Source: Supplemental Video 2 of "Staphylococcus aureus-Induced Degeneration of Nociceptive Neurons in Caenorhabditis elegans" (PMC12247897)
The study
The authors expose C. elegans to Staphylococcus aureus and examine the activity and shape of the ASH nociceptor neurons, and behaviours that depend on them.

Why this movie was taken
It shows the infected condition; Supplemental Video 1 is the E. coli-fed control. The animal (strain CX10979, sra-6p::GCaMP3, picked at L4) spent 3 h at 25 °C on S. aureus SH1000, then was held in a microfluidic chip with tetramisole. GCaMP3 brightens when calcium rises. Display is in false colour, apparently dark blue for low signal to yellow and red for high; no colour key is visible. Labels mark ASH and ASI; a compass gives anterior, posterior, dorsal, ventral. One panel, one focal plane, 40x, 10 images/s, 30 s trial: buffer 0-5 s, 1 M glycerol (aversive) 5-15 s, buffer 15-30 s. The control buffer contains fluorescein and none is listed for the glycerol, so background may change when fluids switch. Scale bar 50 µm.

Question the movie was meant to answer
How does the GCaMP3 signal in the ASH cell body behave before, during and after glycerol in an animal exposed to S. aureus?

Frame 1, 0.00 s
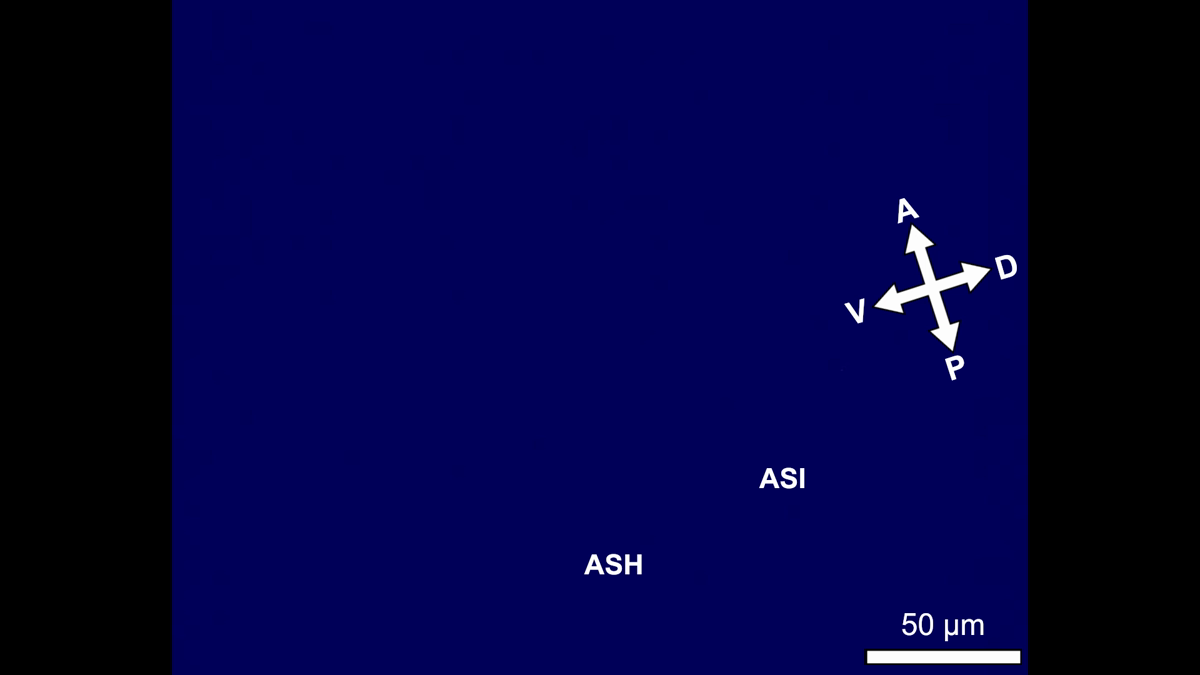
ASH is one of a left-right pair of polymodal nociceptors in the worm's head. Its dendrite runs forward to the nose, where a cilium is exposed to the outside, and its axon enters the nerve ring. In other work, high osmolarity at the cilium activates ASH through the TRPV channel proteins OSM-9 and OCR-2. Depolarization then opens voltage-gated calcium channels, and ASH signals to command interneurons that drive backward escape. Here tetramisole, which activates muscle acetylcholine receptors, holds the body muscles contracted, so ASH can be read without the behaviour. The sra-6 promoter drives GCaMP3 in ASH and also in ASI, a neighbouring amphid neuron. Somatic brightness therefore reports calcium in the cell body, downstream of detection at the cilium.

The glycerol step asks whether ASH, after 3 h on S. aureus, still rests, responds and recovers normally, which needs the E. coli control for comparison.

At this moment the animal should be in buffer, but neither neuron rises above the uniformly low signal beside its label. ASH may be resting with calcium too low to register at this display scale. However, even the fluorescein-containing buffer gives no visible glow, so excitation light may not have been on yet. This frame is therefore not a safe baseline.

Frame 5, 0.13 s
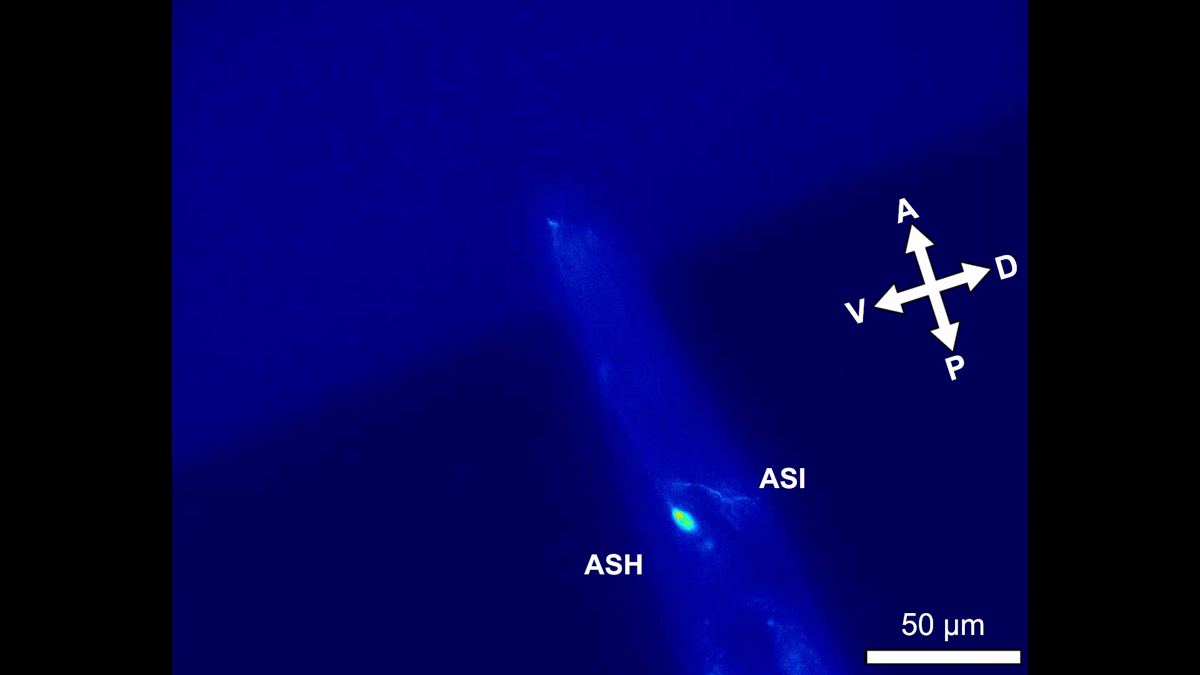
ASH is now visible at rest in buffer, about 5 s before glycerol is due. The apparent jump almost certainly is not a calcium transient: the cell body, nerve-ring processes, body tissue and fluorescein-filled channel all appear together within about 0.1 s, as expected when excitation light comes on. This supports the earlier doubt that the first frame was dark because it was unlit.

The brightest cell body is probably ASH. A thin dendrite runs forward from it to a small bright ending at the nose, where the cilium should meet the flowing fluid. Just anterior to the soma, finer processes cross dorsally, probably axons in the nerve ring. ASI's soma is harder to assign, being dim or out of focus.

ASH already reads high on this scale, but GCaMP3 expression and resting calcium both contribute, so this alone does not show that infection raised its activity. Blue light can itself excite ASH in other work, so the next seconds will be a better baseline.

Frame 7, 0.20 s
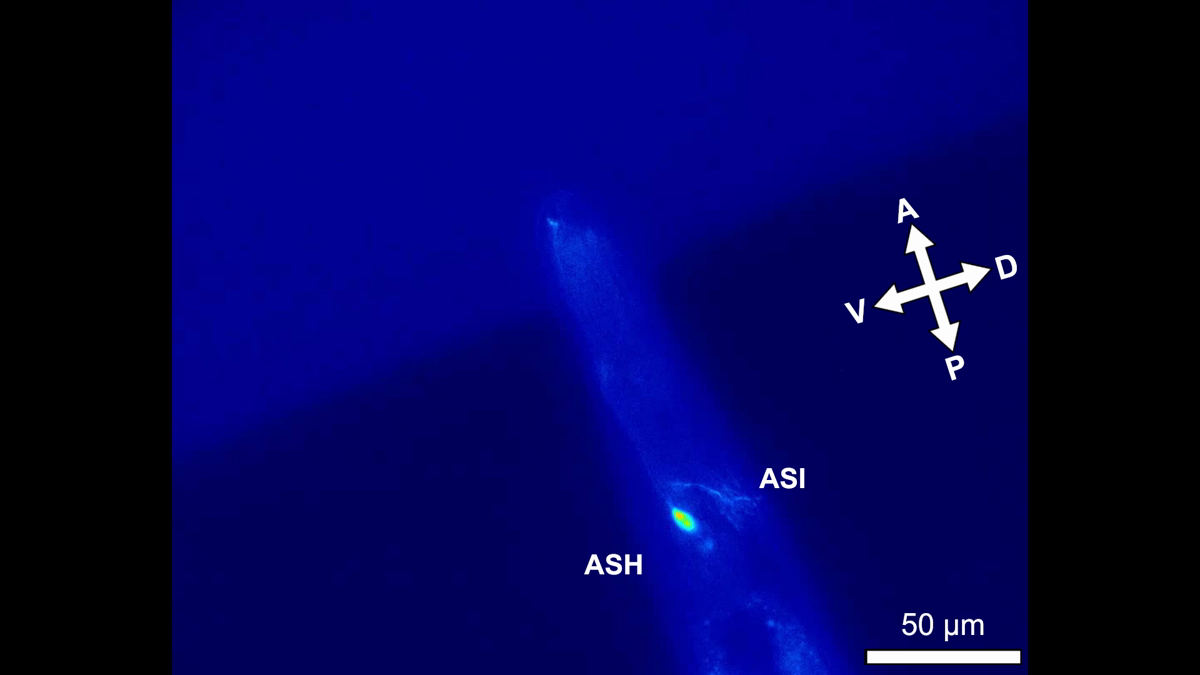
ASH shows no calcium event of its own here: its cell body gains a little GCaMP3 signal, but so do the dendrite, the nerve-ring processes, the spot behind ASH and the surrounding head tissue, all in the same step, as expected for a neuron still in buffer long before glycerol. The shared rise is more likely the first lit image settling to full brightness than calcium spreading through the cell, because body tissue without a calcium signal brightens too.

This extends the earlier reading that the initial jump was illumination. It does not yet rule out a response to blue light, because 0.07 s is less than one camera interval and somatic calcium signals reported by GCaMP3 usually build over hundreds of milliseconds or more. Whether ASH drifts up or down over the next few seconds will show how stable its resting calcium is in this infected animal.

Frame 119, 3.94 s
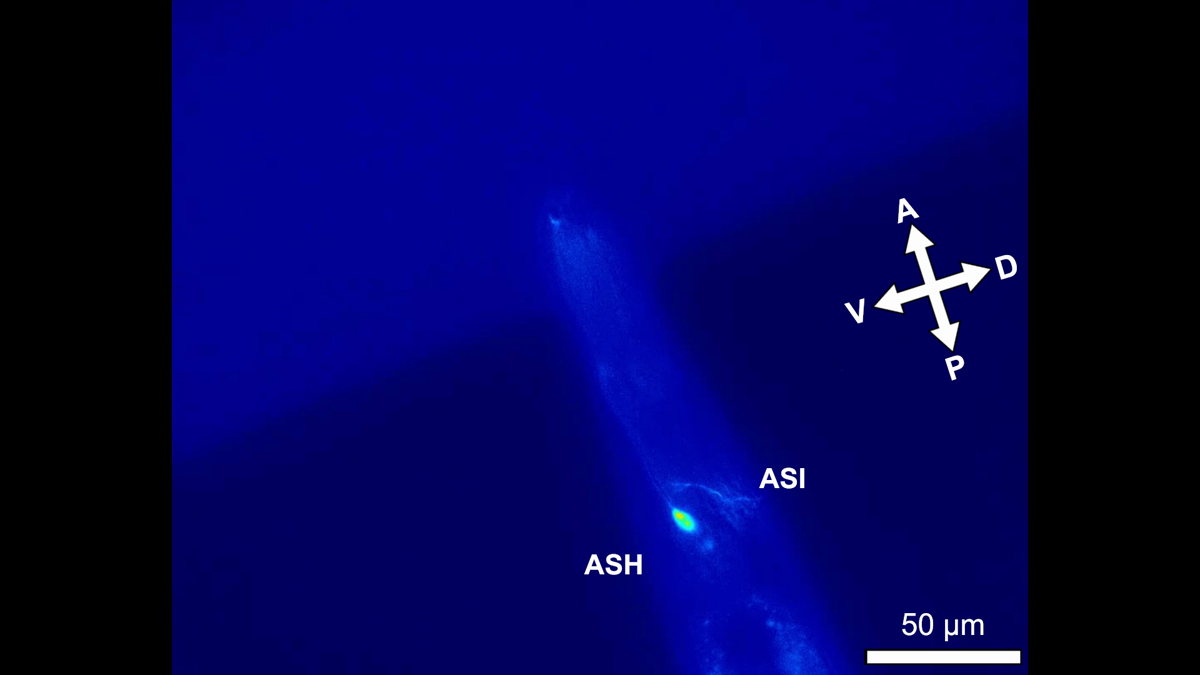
ASH holds a steady resting state through almost 4 s of buffer. Its cell body shows no rise or spontaneous transient in GCaMP3 signal. The hottest part of the soma may be slightly smaller than at the start, but that is too little to separate a small fall in calcium from bleaching or slight focus drift. The fluorescein-filled channel around the nose also stays constant, so the cilium is probably still bathed in buffer, with no sign of an early fluid switch.

This was long enough for a sizeable light-evoked somatic response to build, so the earlier concern about blue light is weakened, though a small response, or one already present when imaging began, could be missed. Calcium entry and removal are probably balanced, with ASH's voltage-gated channels mostly closed. Flatness does not tell us whether infection has shifted the resting level itself, but it gives a usable baseline against which to judge the glycerol response, due in about 1 s.

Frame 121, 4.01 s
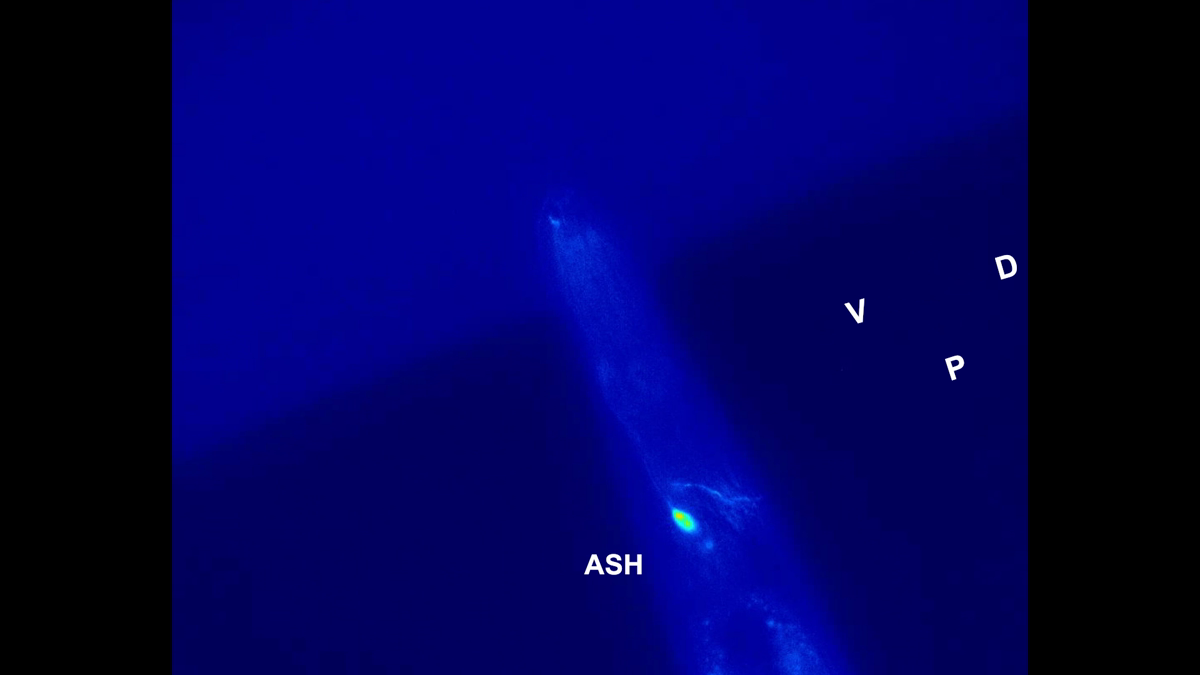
ASH is still at rest in buffer, about 1 s before glycerol is due. The GCaMP3 signal in its cell body keeps the same level and internal pattern, and the dendrite, the ending at the nose and the nerve-ring processes are also unchanged. The only thing that differs is the annotation being removed, which says nothing about either neuron. In particular, the loss of the ASI label does not mean ASI fell silent: the fine processes beside it and the faint spot just behind ASH look as they did before.

An interval of 0.07 s is shorter than one camera exposure cycle, so this frame barely adds to the baseline. The fluorescein signal around the nose is also steady, so the cilium has probably not yet met glycerol. Any rise that follows the switch can therefore be judged against a quiet soma.

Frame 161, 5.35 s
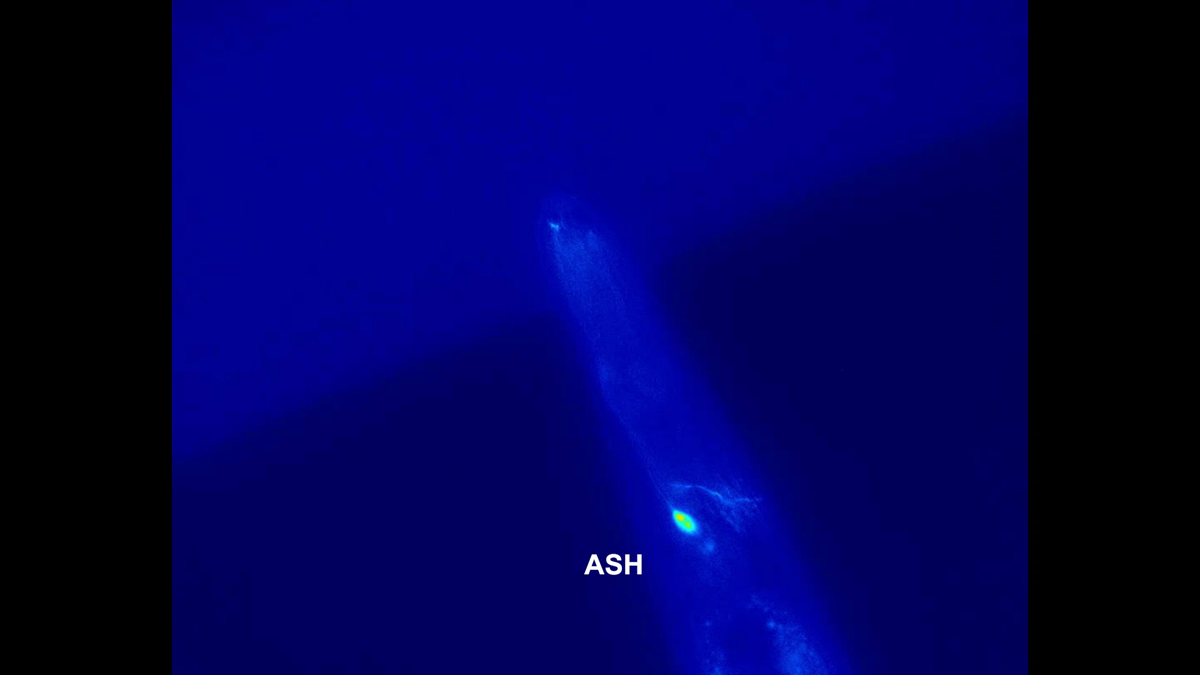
ASH has not yet shown a response in its cell body, although the glycerol step was due about 0.35 s ago. The soma keeps the GCaMP3 level and hot core it had in buffer, and the dendrite and nerve-ring processes do not brighten. This is too early to call a failure to respond: the fluid must first replace buffer at the cilium, and then depolarization must open enough voltage-gated channels for calcium to build in the soma.

Arrival of glycerol is itself unconfirmed, because the channel around the nose still glows as before, with no drop that would mark loss of fluorescein. The nose ending has shifted slightly backward, more than the soma, and the spot behind ASH and deeper granules look blurrier. That could be a pressure change from valve switching, a small residual muscle contraction or early osmotic shrinkage, with a slight focus change. It is not evidence of ASH-driven escape.

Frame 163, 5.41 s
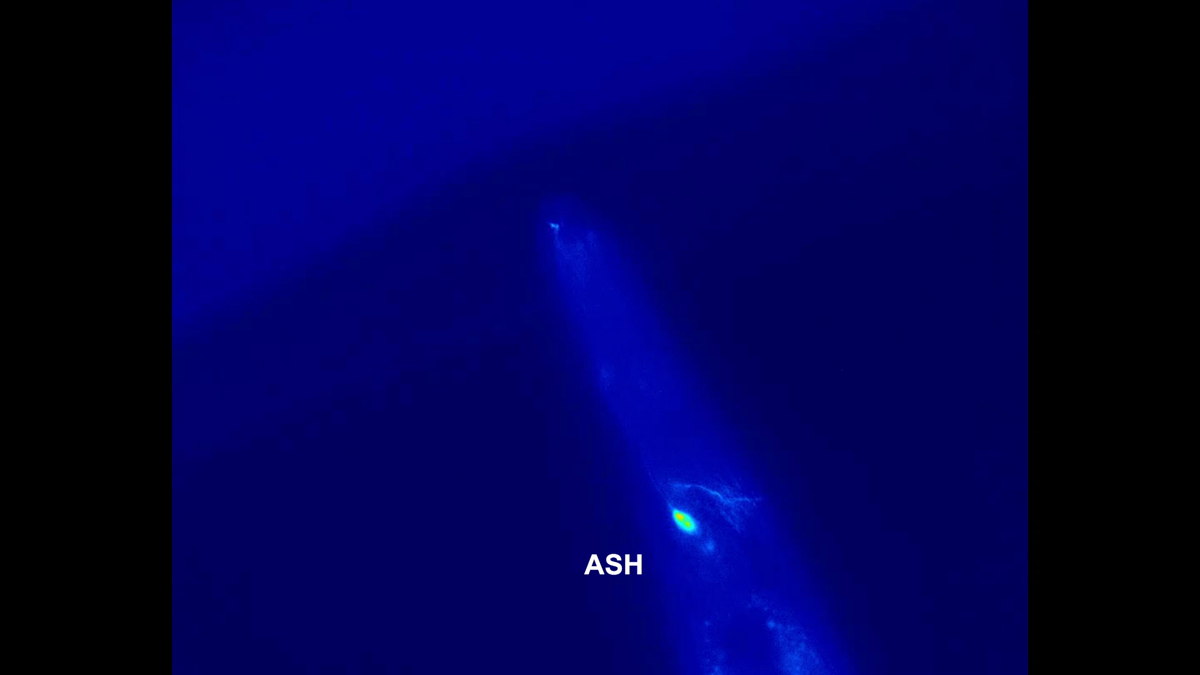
ASH's cilium has probably just met glycerol. The fluorescein-containing buffer has withdrawn from around the nose, leaving the tip in non-glowing fluid with the remaining buffer stream ahead of it. Since no fluorescein is listed for glycerol, this is the expected sign of the switch, and the response delay should be counted from about 5.4 s rather than the nominal 5 s. The anterior head also dims, most likely because glowing fluid no longer lies over and around it, not because calcium fell in ASH. The nose ending stands out more mainly against this darker background, so a local calcium rise there cannot be claimed.

ASH's soma keeps its baseline GCaMP3 level. If TRPV channels are already opening at the cilium, depolarization has not yet produced a readable calcium rise in the soma. The nose's earlier backward shift preceded this exchange, making osmotic shrinkage less likely and valve-related pressure more likely.

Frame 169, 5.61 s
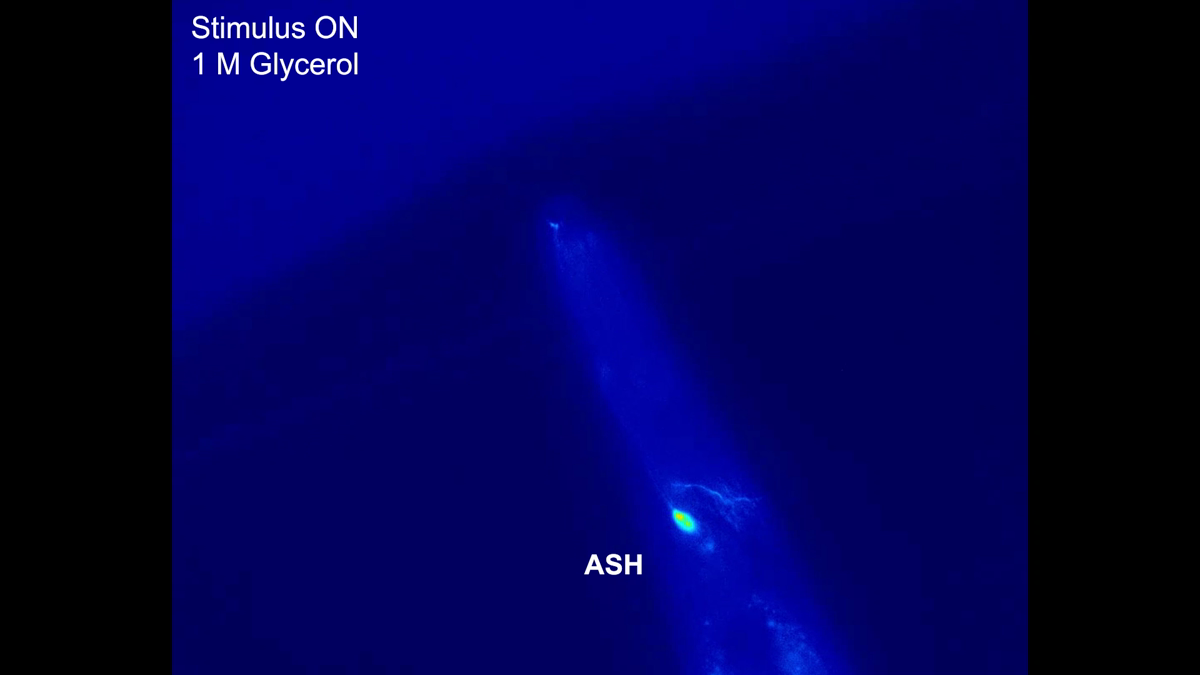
ASH is now in the early delay between meeting glycerol and any readable response in its cell body. The authors' stimulus label comes on within 0.05 s of the fluorescein stream pulling away from the nose, which supports about 5.4 s as the start of exposure. The faint fluorescein left beside the nose then fades further while the buffer stream ahead stays put, so the cilium is probably now in nearly undiluted glycerol.

The soma keeps its baseline GCaMP3 level and hot core, and the dendrite, nose ending and nerve-ring processes do not brighten. About 0.2 s after contact, that is not yet a failed response. Receptor current at the cilium may already be depolarizing ASH, but calcium must still enter through voltage-gated channels, fill the soma's volume and bind GCaMP3, and only about two camera images cover this period. The next second will be more telling about whether this infected animal's ASH responds.

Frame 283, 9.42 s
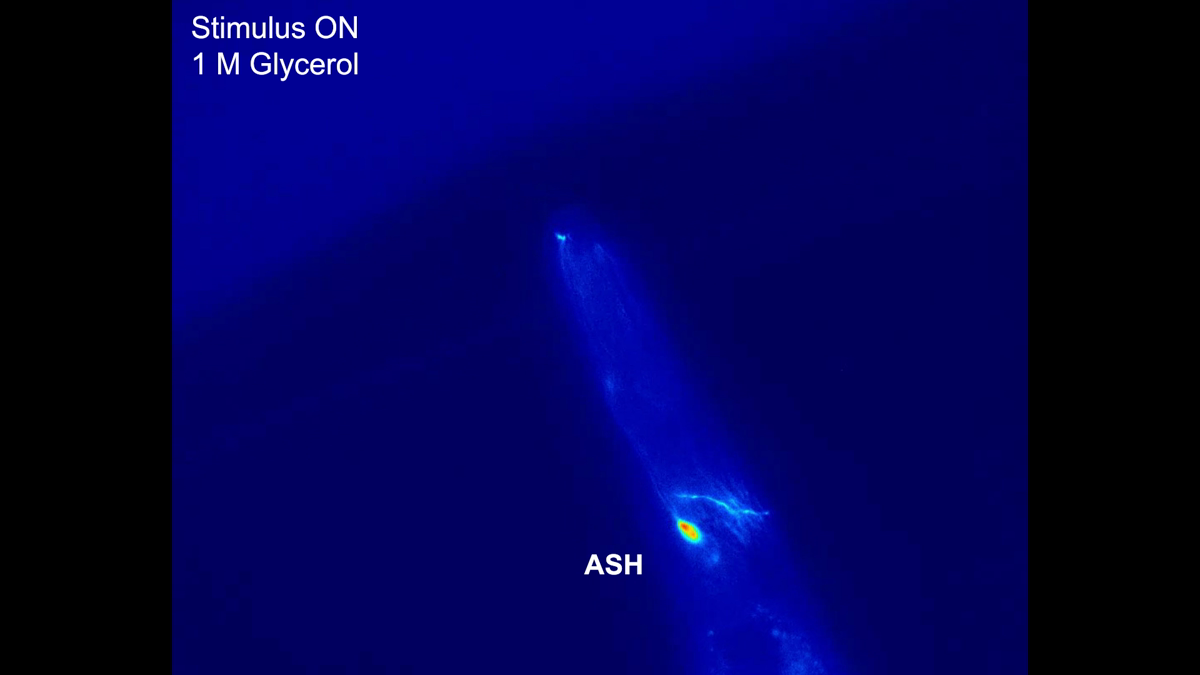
ASH now responds to glycerol: calcium climbs in its cell body, slowly at first and then steadily. The soma stays flat for about 1.5 s after contact, starts to rise near 7 s, passes its pre-glycerol level by about 7.4 s, and by 9.4 s its hot core is clearly stronger and larger. Cilium receptor current has probably depolarized ASH enough to open voltage-gated calcium channels. The main nerve-ring process brightens from about 6.5 s, slightly before the soma, consistent with calcium entry in the axon, where it would drive transmitter release, and with its smaller volume filling faster.

The head slides backward by about 4-5 µm after 8.2 s, and fine processes near the nose sharpen, so refocusing may contribute to the later gain. However, the soma and nerve-ring process rise before this shift, while the nose ending is dimming and gut granules stay constant, which favours real calcium. The slide could be residual muscle contraction or fluid pressure; escape cannot be inferred.

Infected ASH therefore still responds. In the E. coli-fed control movie the soma begins to rise within about 0.4 s of glycerol reaching the nose, so the onset here is slower than in that one animal, though one pair cannot assign the difference to infection.

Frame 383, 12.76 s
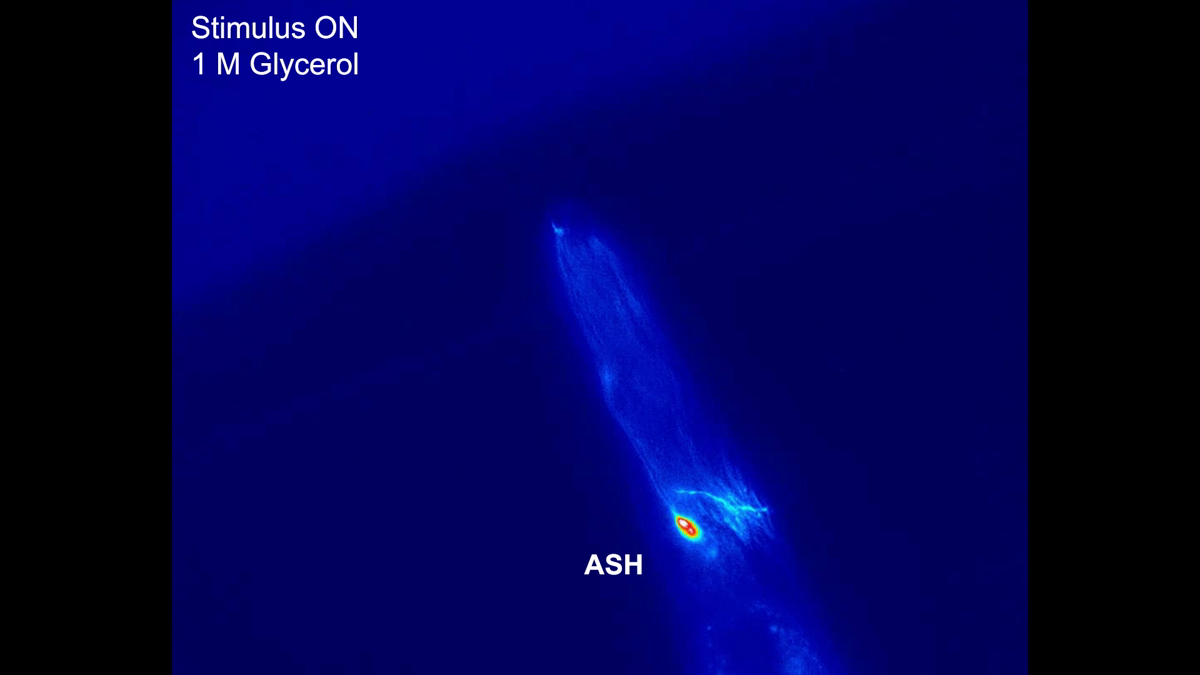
ASH keeps accumulating calcium in its cell body more than 7 s after glycerol reached the nose. The GCaMP3 rise is smooth and sustained: the hot core strengthens, its anterior part passes into the top of the display range near 11 s, and that region enlarges and gains a second spot by 12.8 s. Calcium entry through voltage-gated channels therefore probably still exceeds pumping and buffering, but the gain slows from about 11 s to roughly half its earlier rate by 12-13 s. The unclipped outer part of the soma slows as well, so clipping of the core is not the whole reason; entry may be declining or removal catching up.

The nose ending dims until about 11 s and then partly recovers. The nose and soma also edge forward from about 10.3 s and fine fibres in the head sharpen, so focus probably changed, and a fall in ciliary calcium cannot be inferred. The dendrite brightens modestly along with the soma. The main nerve-ring process gains little contrast against its surroundings after about 10 s while the soma still climbs, so axonal calcium probably levels off earlier than somatic calcium, although focus may also contribute.

